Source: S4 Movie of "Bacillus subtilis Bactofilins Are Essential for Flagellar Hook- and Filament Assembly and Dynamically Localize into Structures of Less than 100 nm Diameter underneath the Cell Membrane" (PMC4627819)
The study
Bactofilins are a widely conserved family of bacterial proteins implicated in cell shape and motility. The authors delete, tag and image the two B. subtilis bactofilins to ask what they do in swimming motility and flagella, and where they sit in the cell.

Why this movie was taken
It is one of two example recordings of BacE in live cells. The rod-shaped bacteria express BacE with YFP fused to its N-terminus, probably from the original gene locus under a xylose-inducible promoter (strain JEA102; the movie caption does not name the strain). The single greyscale panel is YFP fluorescence, excited with a 515 nm laser; brighter means more YFP-BacE. The text gives 0.2 s intervals for this movie, so 30 frames would cover about 6 s. No clock or scale bar is printed in the frames shown.

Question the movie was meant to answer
How is YFP-BacE distributed within the cells, and does its position change or stay the same over a few seconds?

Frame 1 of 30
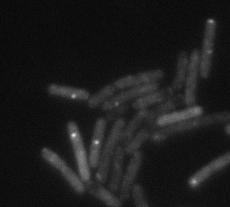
These *B. subtilis* rods carry BacE in two pools, a dim one spread through the cell and a few compact assemblies. Bactofilins elsewhere polymerise without nucleotide through a β-helical core, and many associate with the membrane, so each focus is probably a multimer drawing on the diffuse subunits. BacE and BacF are being tested for a role in swimming, which depends on flagella whose basal bodies sit in the envelope along the cell body.

The assemblies are sparse: several rods have one dominant YFP-BacE focus, while many show none in this focal plane. One focus lies against the long side of its cell, others sit nearer mid-cell or just short of a pole, and two are at poles, so BacE is not confined to one landmark. The peripheral focus suggests membrane contact, but a single optical plane cannot prove it. The diffuse level differs between neighbours, probably from uneven xylose induction, and one of the brightest rods lacks a clear focus, so abundance alone does not seem to dictate assembly.

The next seconds test anchoring. Free subunits should mix along a rod within about a second and an untethered cluster should wander, whereas an envelope-attached one should hold its place. Tag-driven aggregation remains possible.

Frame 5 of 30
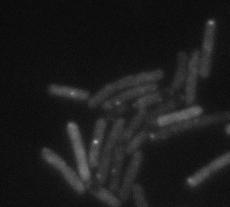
BacE assemblies split into mobile and stationary ones within about 0.8 s. In the brightly induced rod, the subpolar focus smears, moves roughly one cell width to the nearby pole and is no longer distinct there, while in its neighbour a similarly compact YFP-BacE focus stays put. The focus at the side of the isolated rod spreads into a broad haze over the midline, then a compact but weaker one re-forms there. If it is the same assembly, it is not fixed at that edge, which weakens my earlier hint of anchoring. A faint focus in a dim crowded rod also shifts most of a cell width lengthwise in about 0.4 s.

Such rapid, uneven movement fits loosely held multimers diffusing through cytoplasm or along the curved membrane, blurred while moving or while out of focus; a midline position could still be membrane above or below. Bleaching or disassembly may contribute, but neither explains the displacement or the compact re-formation. Polar foci persist with small shifts around the cap, perhaps confined there. The stationary ones are probably tethered or simply larger and slower; the diffuse pool looks unchanged.

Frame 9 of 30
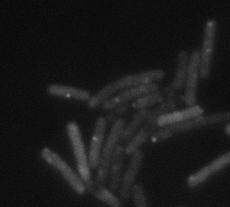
BacE assemblies alternate between local pauses and short moves over this 0.8 s. In the isolated rod the YFP-BacE focus returns from the midline to the same long side within about 0.4 s, but about half a cell width further along, then stays there. This revives transient envelope contact, or sliding around the membrane, as an explanation, although chance cytoplasmic wandering could look similar.

In the brightly induced rod a focus reappears at the pole for several frames and then fades again. That makes loss from the focal plane, or blurring by motion, likelier than disassembly for the earlier disappearance. Another polar focus, at the tip of a rod away from the crowd, is sharp for three frames and then loses more than half its contrast in a single 0.2 s step, far faster than bleaching. The neighbour I called stationary drifts by a fraction of a cell width and dims, so it is better described as slow or confined.

The focus at the tip of the long, dim rod holds its polar region while shifting slightly. Another rod's polar signal weakens, though it stays distinct, as a body focus returns close to where one sat in the first frame, so that rod probably carries two assemblies. The diffuse pool dims modestly, consistent with bleaching, so focus brightness is a poor measure of assembly size.

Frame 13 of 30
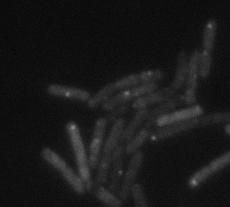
BacE assemblies keep returning to or lingering at certain sites while others travel, as expected if they diffuse and are intermittently held near the envelope. In the brightly induced rod a YFP-BacE focus is back at the same pole within 0.2 s and stays there, strengthening the case for focal-plane loss and polar confinement over disassembly. The detached rod's tip focus, which had collapsed by the end of the last interval, sharpens again in the same cap over about 0.6 s; return of an existing multimer is likelier than so rapid a build-up from subunits.

The isolated rod's assembly stays by its long side throughout, so contact there can last at least about a second. In one of the crowded rods, by contrast, a focus advances roughly a cell width along the cell in same-direction steps, the first about half a cell width and the rest smaller. Four steps cannot distinguish directed transport from chance diffusion.

The brightly induced rod's neighbour shows its focus moving from edge toward midline, with a second weak spot briefly nearby, so it may contain two assemblies rather than the one I followed. The diffuse level steps up along that rod at the same place, so the focus may sit beside a septum between sister cells. As it blurs, part of what remains there is simply the brighter compartment.

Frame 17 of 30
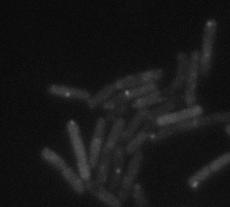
BacE assemblies now differ mainly in how tightly they are held. The isolated rod's YFP-BacE focus keeps its place by the long side for another 0.8 s, shifting only a few hundredths of a cell width per frame, and one crowded rod's bright focus barely moves along its cell. Other foci in this field wander several times further in that time, so both are probably held at the envelope, directly or through a partner, although very large, slow aggregates could look similar and the assemblies' true size is below optical resolution.

Polar assemblies are looser. In the brightly induced rod the focus slides from just inside the cap to the tip, blurs, then returns faintly. This fits movement within the cap and through focus, without excluding bleaching. Another polar focus shifts slightly but stays in its cap, while the one at the tip of the long, dim rod weakens.

A faint focus in a dim crowded rod moves a fraction of a cell width one way along the cell, then back. Such reversal suits confined diffusion better than directed transport. None of this identifies the binding site as a flagellar basal body.

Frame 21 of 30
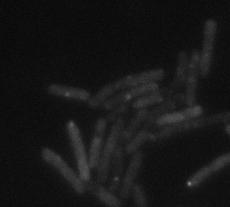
BacE assemblies switch between holding and moving. In the crowded rod I had called probably held, the YFP-BacE focus crosses roughly half the cell's width within 0.2 s, then shifts only slightly. My envelope-tether reading was too firm for that one: release, or sliding around the membrane seen in projection, fits better. The isolated rod's focus keeps its place by the long side and remains the best case for anchoring.

In a dim crowded rod, a focus moves about one cell width lengthwise in four same-direction steps. Unbiased diffusion would do that about one time in eight, so directed transport is still not needed.

At the poles, one assembly slides from just inside the cap to its very tip and sharpens, which bleaching cannot cause; it probably moves into focus. The brightly induced rod's focus blurs and re-forms within its cap. Two other polar foci fade, through focus loss, departure or bleaching.

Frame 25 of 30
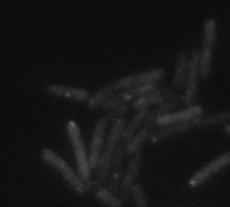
BacE assemblies stay near the sites they already occupied, with most motion now local. The isolated rod's YFP-BacE focus has kept its long-side position for over three seconds, which strengthens the case for anchoring there, though the anchor is unseen. The crowded-rod focus that jumped sideways earlier now makes only small back-and-forth shifts, dims and recovers, so it may have been caught again.

In the brightly induced rod the polar signal spreads just inside the cap, sharpens against one side, then returns toward the tip. Another polar focus slides slightly inward from its tip and dims. Both behave like assemblies moving within a cap that limits their escape. The focus in the long, dim rod's tip, which had faded, becomes distinct again within 0.8 s, so bleaching cannot explain its earlier fading; return to focus is likelier than rebuilding. A third polar focus, lost about a second ago, has not come back, so escape, bleaching or a longer stay out of focus remains possible there.

The dim crowded rod's focus steps back almost half a cell width against its earlier run, then hovers, which argues against sustained transport.

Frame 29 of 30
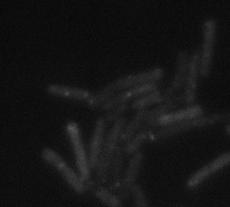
BacE ends the recording with both held and mobile assemblies. The isolated rod's YFP-BacE focus, despite a slight inward shift, stays near its long-side site, now for more than four seconds, which remains the best evidence for tethering. By contrast, the dim crowded rod's focus hardly moves and then travels nearly a cell width lengthwise in about 0.4 s. That burst looks like release from a hold followed by diffusion, though two steps cannot exclude transport.

Polar confinement does not guarantee continued visibility: the detached rod's bright tip focus dims sharply and is lost within about 0.4 s, as it did once before and then returned. The diffuse pool dims only gradually, so departure from the focal plane or blurring by motion is likelier than bleaching alone. The brightly induced rod's focus sharpens inside its cap, then spreads again.

Faint new spots appear near one pole of the isolated rod, in an adjacent tip and along another rod. They could be assemblies entering focus, which would mean one-focus counts miss some, but two barely exceed the usual tip signal and all need confirmation in later frames.

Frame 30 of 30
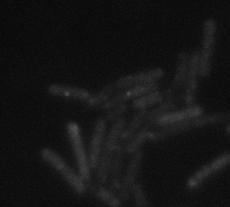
BacE finishes with the same mix of held and mobile assemblies. Over this last 0.2 s the isolated rod's YFP-BacE focus stays at its long-side site, and a crowded rod's bright focus barely shifts, as expected for multimers held or slowed at the envelope. A focus at the edge of the crowd dims and blurs with a small displacement, probably leaving focus. The dim crowded rod's focus, which had just been travelling, is no longer distinct.

The faint spots near one pole of the isolated rod and in the adjacent tip blur into the diffuse signal, and the one along another rod weakens. My suggestion that single-focus counts miss assemblies is therefore not confirmed: these may be small, fast multimers crossing the focal plane, or noise. One rod's polar signal becomes slightly more distinct, too small a change to interpret from one frame.

Over about 6 s, then, BacE combines a diffuse pool with assemblies that pause, wander locally or occasionally travel, without demonstrated directed transport. The anchor remains unidentified, and a link to flagellar basal bodies would need co-labelling.

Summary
BacE exists as a diffuse pool plus sparse compact assemblies, probably multimers, most of which move while a few are held for a time. At 0 s several rods carry one dominant YFP-BacE focus at a pole, near a pole or along the body. By 0.8 s the brightly induced rod's focus has moved about one cell width to the nearby pole, where it repeatedly fades and returns. The isolated rod's focus leaves its long side, blurs across the midline, returns at a site about half a cell width further along, and holds there from about 1.2 to 5.8 s. A crowded rod's focus travels about a cell width lengthwise between about 1.6 and 2.6 s, then stays near one lengthwise position, jumping across the cell once. Polar foci mostly move within their caps.

Over 0.8 s the isolated rod's held focus shifts by about a tenth of a cell width, against roughly a quarter to two fifths for the polar foci. Diffusion with intermittent capture, perhaps at the envelope, fits this behaviour, and directed transport is not needed. The diffuse pool loses about half its signal, consistent with bleaching, while quick losses and returns of foci suggest movement through the focal plane or motion blur.

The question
The movie answers partly. Distribution is clear: frame 1 shows diffuse YFP-BacE in all visible rods and discrete foci in only some, at poles and along the body. Position mostly changes: frames 1 to 5 show the subpolar focus moving to the pole, and frames 9 to 14 show the crowded-rod focus travelling. The clearest exception is the isolated rod's focus, nearly fixed in frames 7 to 30. Polar foci are mobile but mostly confined locally. A later paper summarises BacE assemblies as few per cell and highly mobile, and BacF as relatively static (PMC9103452), which fits most foci here.

One focal plane, 0.2 s sampling and bleaching leave membrane attachment, the number of assemblies per cell and the identity of faint foci unresolved. Nothing here shows whether the held sites are flagellar basal bodies. Basal bodies in *B. subtilis* are overwhelmingly stationary (PMC12153297), and FliG foci in a companion recording barely move, so the mobile BacE assemblies are unlikely to ride on mature ones.

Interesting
1. The isolated rod's assembly moves first and then holds for more than four seconds, which could mean capture by an envelope partner. I am fairly sure of the hold and unsure of the partner. TIRF tracking with a labelled basal-body protein such as FliM, and in flagellar mutants, would test it.

2. One of the brightest rods shows no persistent focus, whereas dimmer rods do. Assembly may need a nucleation event or partner such as BacF, rather than just a high BacE level. Confidence is low, because foci may lie out of focus. Z-stacks across xylose doses, with and without *bacF*, would test this; native-level expression and a different monomeric tag would check for tag-driven clustering.

3. Several polar foci fade and reappear within the same cap, suggesting local trapping. Nucleoid exclusion of a large multimer could do this as well as polar binding; protein aggregates in *B. subtilis* are kept at poles that way (PMC10536567). The trap may be leaky: one polar focus is lost at about 3.4 s and never returns, and a companion BacE recording shows a polar focus leaving its cap. I am fairly sure of the confinement, but not of its cause. Imaging with a DNA stain, or after nucleoid compaction, should separate these: excluded assemblies would spread into newly DNA-free space, while bound ones would stay.

